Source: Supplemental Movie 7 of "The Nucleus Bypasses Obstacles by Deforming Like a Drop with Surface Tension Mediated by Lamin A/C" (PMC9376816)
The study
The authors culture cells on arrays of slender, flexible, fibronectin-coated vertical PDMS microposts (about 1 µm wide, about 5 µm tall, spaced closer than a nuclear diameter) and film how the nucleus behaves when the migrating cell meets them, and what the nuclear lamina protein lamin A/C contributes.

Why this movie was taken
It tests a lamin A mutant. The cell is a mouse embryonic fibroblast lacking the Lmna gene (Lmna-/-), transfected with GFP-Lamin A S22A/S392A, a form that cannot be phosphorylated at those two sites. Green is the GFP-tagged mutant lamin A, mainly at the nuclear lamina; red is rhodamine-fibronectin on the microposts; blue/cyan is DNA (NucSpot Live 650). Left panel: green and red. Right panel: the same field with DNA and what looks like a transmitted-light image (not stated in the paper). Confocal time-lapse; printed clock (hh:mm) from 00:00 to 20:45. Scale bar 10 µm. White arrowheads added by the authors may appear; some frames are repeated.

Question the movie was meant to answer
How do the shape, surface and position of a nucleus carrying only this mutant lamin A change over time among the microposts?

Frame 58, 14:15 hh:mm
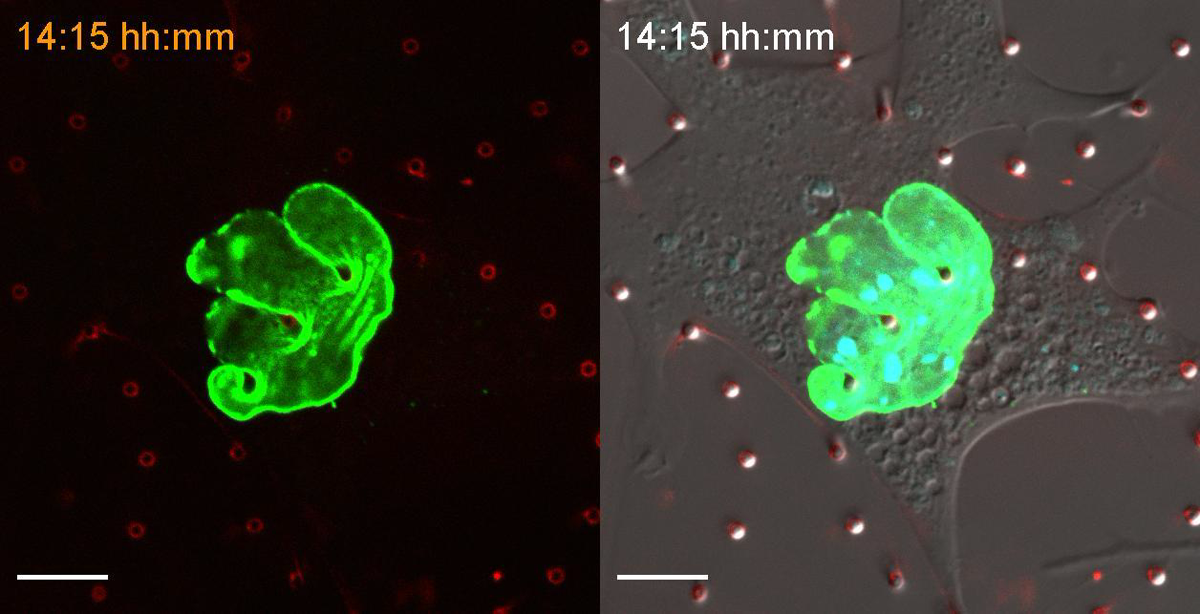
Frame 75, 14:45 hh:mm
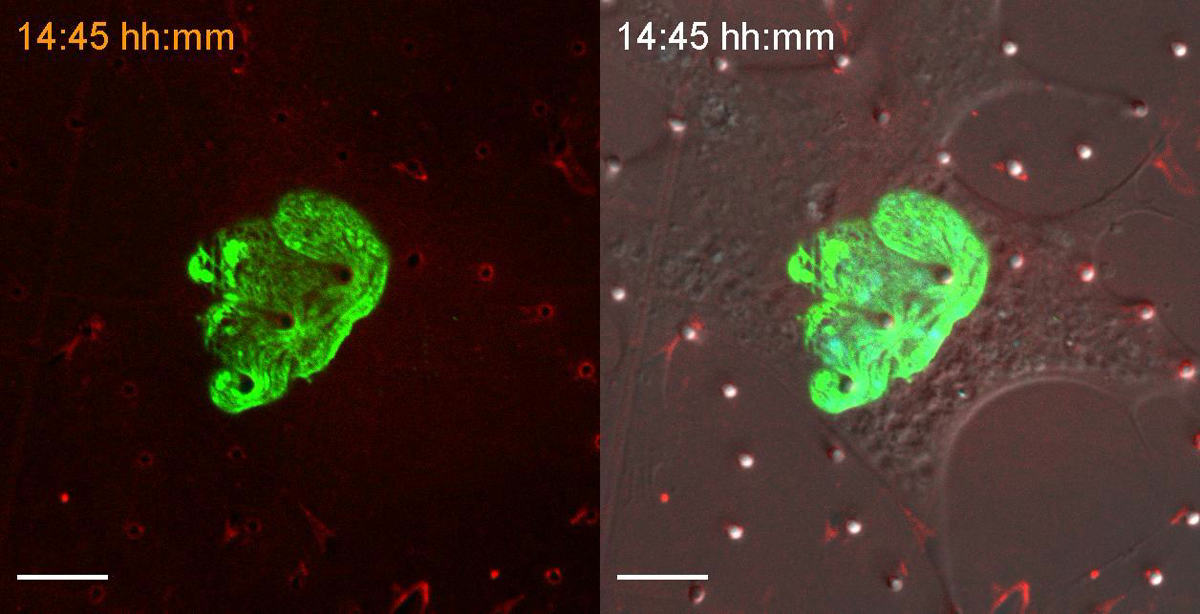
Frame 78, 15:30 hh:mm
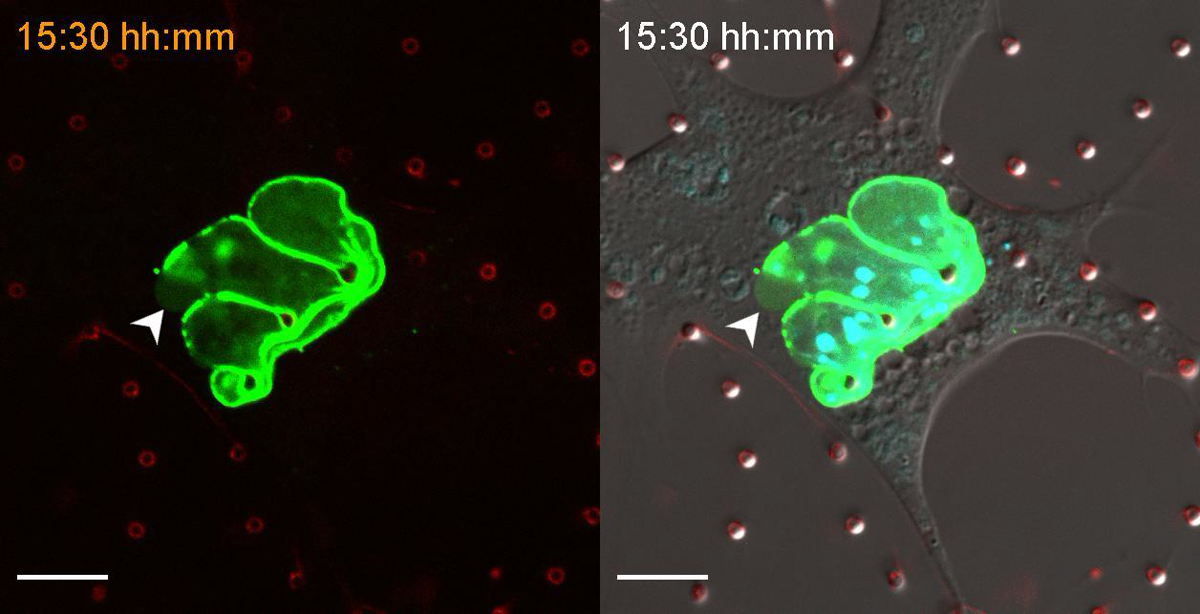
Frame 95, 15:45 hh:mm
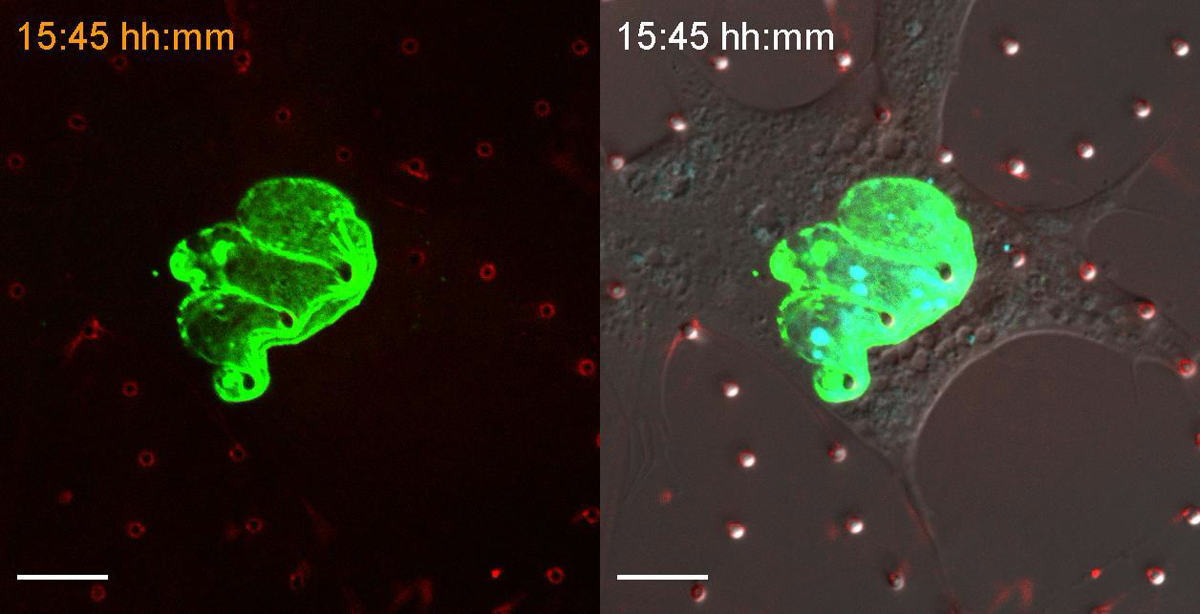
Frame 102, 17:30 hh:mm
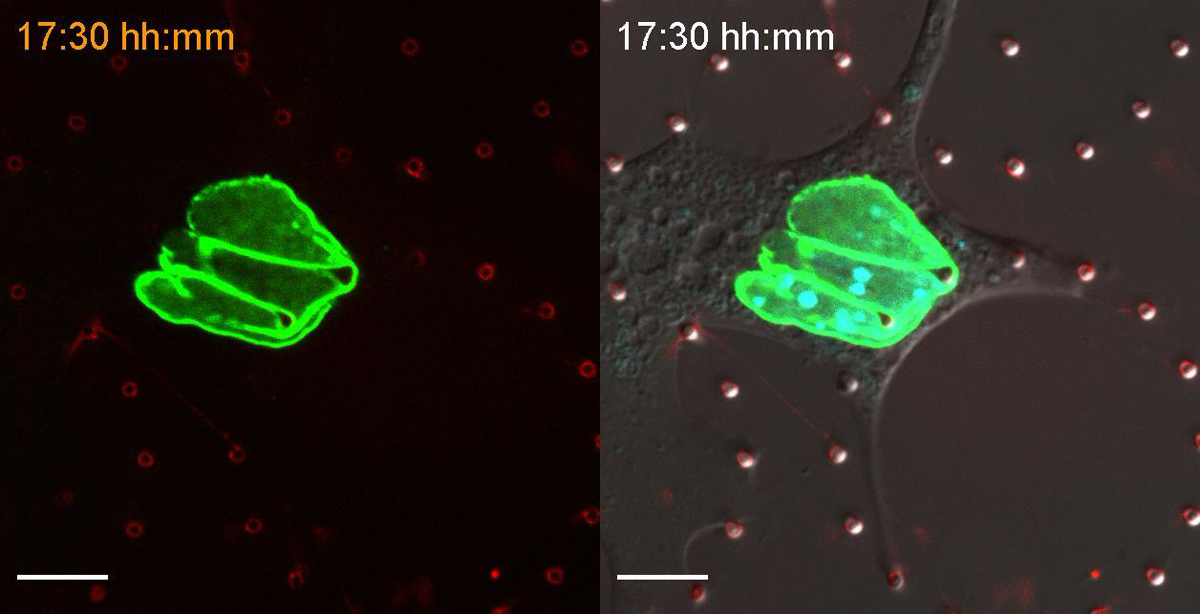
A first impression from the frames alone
Hernias recur on neighbouring lobes, and one that the authors did not mark disappears without deflation. Seen: dim, rimless bulges protrude at 14:30 (adjacent lobe) and 15:30 (middle lobe). Each is gone in the next frame, with a smaller nuclear cross-section. A similar bulge swells from the middle lobe at 17:30 and is gone by 18:15, when that tip shows a GFP-lamin A rim and the notes found no fall in cross-section. Known: hernias at lamin gaps can burst and be resealed. Inference: the same weak site may have two outcomes, bursting or resorption/covering, within one nucleus, and the nucleus must regain pressure between events. The background does not explain why one bulge was resorbed.

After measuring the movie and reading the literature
Unmarked nuclear bulge vanished, but deflation not excluded
One mutant-lamin nucleus caught on tiny posts pushed out three soft, DNA-poor bulges in turn; the third, unmarked by the authors, was said to vanish without the nucleus deflating, but the nucleus briefly shrank by about a tenth within 30 minutes, so the movie cannot tell whether it burst or was absorbed.

No leakage marker and no z-stack were recorded, so neither rupture nor its absence can be shown for any bulge in this movie. Everything below concerns one nucleus.

The nucleus carries only a lamin A that cannot be phosphorylated at two sites. As it entangles on the posts, its lamin gathers into bright clumps at the lobe tips with dim gaps between. Three times the envelope bulges through a gap: at 14:30 on one lobe, at 15:30 and 17:30 on its neighbour. All three bulges lack a lamin rim, hold less GFP than nearby nucleoplasm and show no detectable DNA. The authors marked the first two. The third is unmarked, yet visible in the 360-minute panel of their Figure 6C.

The first reader proposed one weak site with two fates, bursting and quiet resorption. The 'one site' part fails: the two bulges on the middle lobe lie on opposite sides of the tip clump. The 'no deflation' part is open. Area is 351 µm² at 17:30, 346 at 17:45, 313 at 18:00 and 353 at 18:15. The fall at 18:00 holds at every threshold tried and is the deepest one-frame dip of 36. By the authors' own criterion, a fall in cross-section, this bulge could also have burst.

Three results speak against that. The bulge is already unseen at 17:45, when area has barely changed. Area recovers by 18:15, unlike after the first two bulges. And large falls are not specific: of the four steps of 9% or more among 37, one follows a marked bulge, one the unmarked bulge, and two no visible bulge at all, while the second marked event is only -6% at the same threshold. Focus also jumps between frames. I put pressure loss in the third event at 0.45, resorption without rupture at 0.3.

What is firm is the ending. From 18:15 a lamin rim lies outside the old gap, and a small dark pocket remains inside the lobe. Repair, sliding lamina or folding of the lobe could each give this picture. Lamin A S22A did not accumulate at laser-made ruptures, so rapid recruitment is not the safest assumption. Other mutant nuclei in Figure S2 also have interrupted rims, but no other mutant movie exists to count bulges, and the wild-type rescue is a single nucleus without them.

Repeated rupture, blebs that never rupture and short-lived, reabsorbed secondary blebs are already measured in mouse fibroblasts. This is another example in a new setting.

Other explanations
(a) Resorption or covering without rupture (the first reader's reading), about 0.3. For: area unchanged at 17:45 and restored by 18:15, rim at 18:15. Against: the 18:00 dip. (b) Lobe folding: tip and inner clumps close together as the nucleus is pulled, pinching or hiding the gap, about 0.2. For: the gap is already dim from 14:15, the outline shifts between 17:30 and 18:15, a dark pocket survives inside. Against: a bulge clearly protrudes at 17:30. (c) Focus alone, about 0.05. For: focus changes at 17:45 and 18:00. Against: at 18:15-18:30, in a plane close to that of 17:30, the bulge is absent and a rim is in its place; no z-stack excludes it.

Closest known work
PMC13761373 (opened), the nearest: NLS-GFP blebs in mouse embryonic fibroblasts; 2.2 ruptures per wild-type bleb, about 10% of blebs without rupture, about half reabsorbed in interphase, most secondary blebs short-lived. Same: bursting and resorption as alternative fates, several blebs on a nucleus. Left as new here: only the setting (posts, S22A/S392A lamin A) and the enclosed pocket under a later rim, 1 event. PMC4962089 (opened): repetitive ruptures in lamin A/C-deficient cells by NLS leakage. PMC9617480 (opened): lamin A S22D but not S22A accumulated at laser ruptures, so the late rim need not be rapid recruitment. PMC11731451 (opened): T19A/S22A lamin A gives blebbing and misshapen nuclei; no live bleb fate in the passages read. PMC8909658 (abstract only): mobile A-type lamins recruited to ruptures through BAF.

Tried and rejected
Cytoplasmic GFP as leak readout: at most about 2 grey levels above background, uninformative; late values corrupted, cause not checked. Area fall as a rupture test: not specific, 2 of 4 large falls have no visible bulge. Right-panel outline: agrees (303, 275, 339 µm² at 17:45, 18:00, 18:15) but contains the GFP, so not independent. One view request used a wrong folder name. A smooth grey body beside the movie 6 nucleus near its end lacks GFP and DNA signal and was not treated as a hernia.

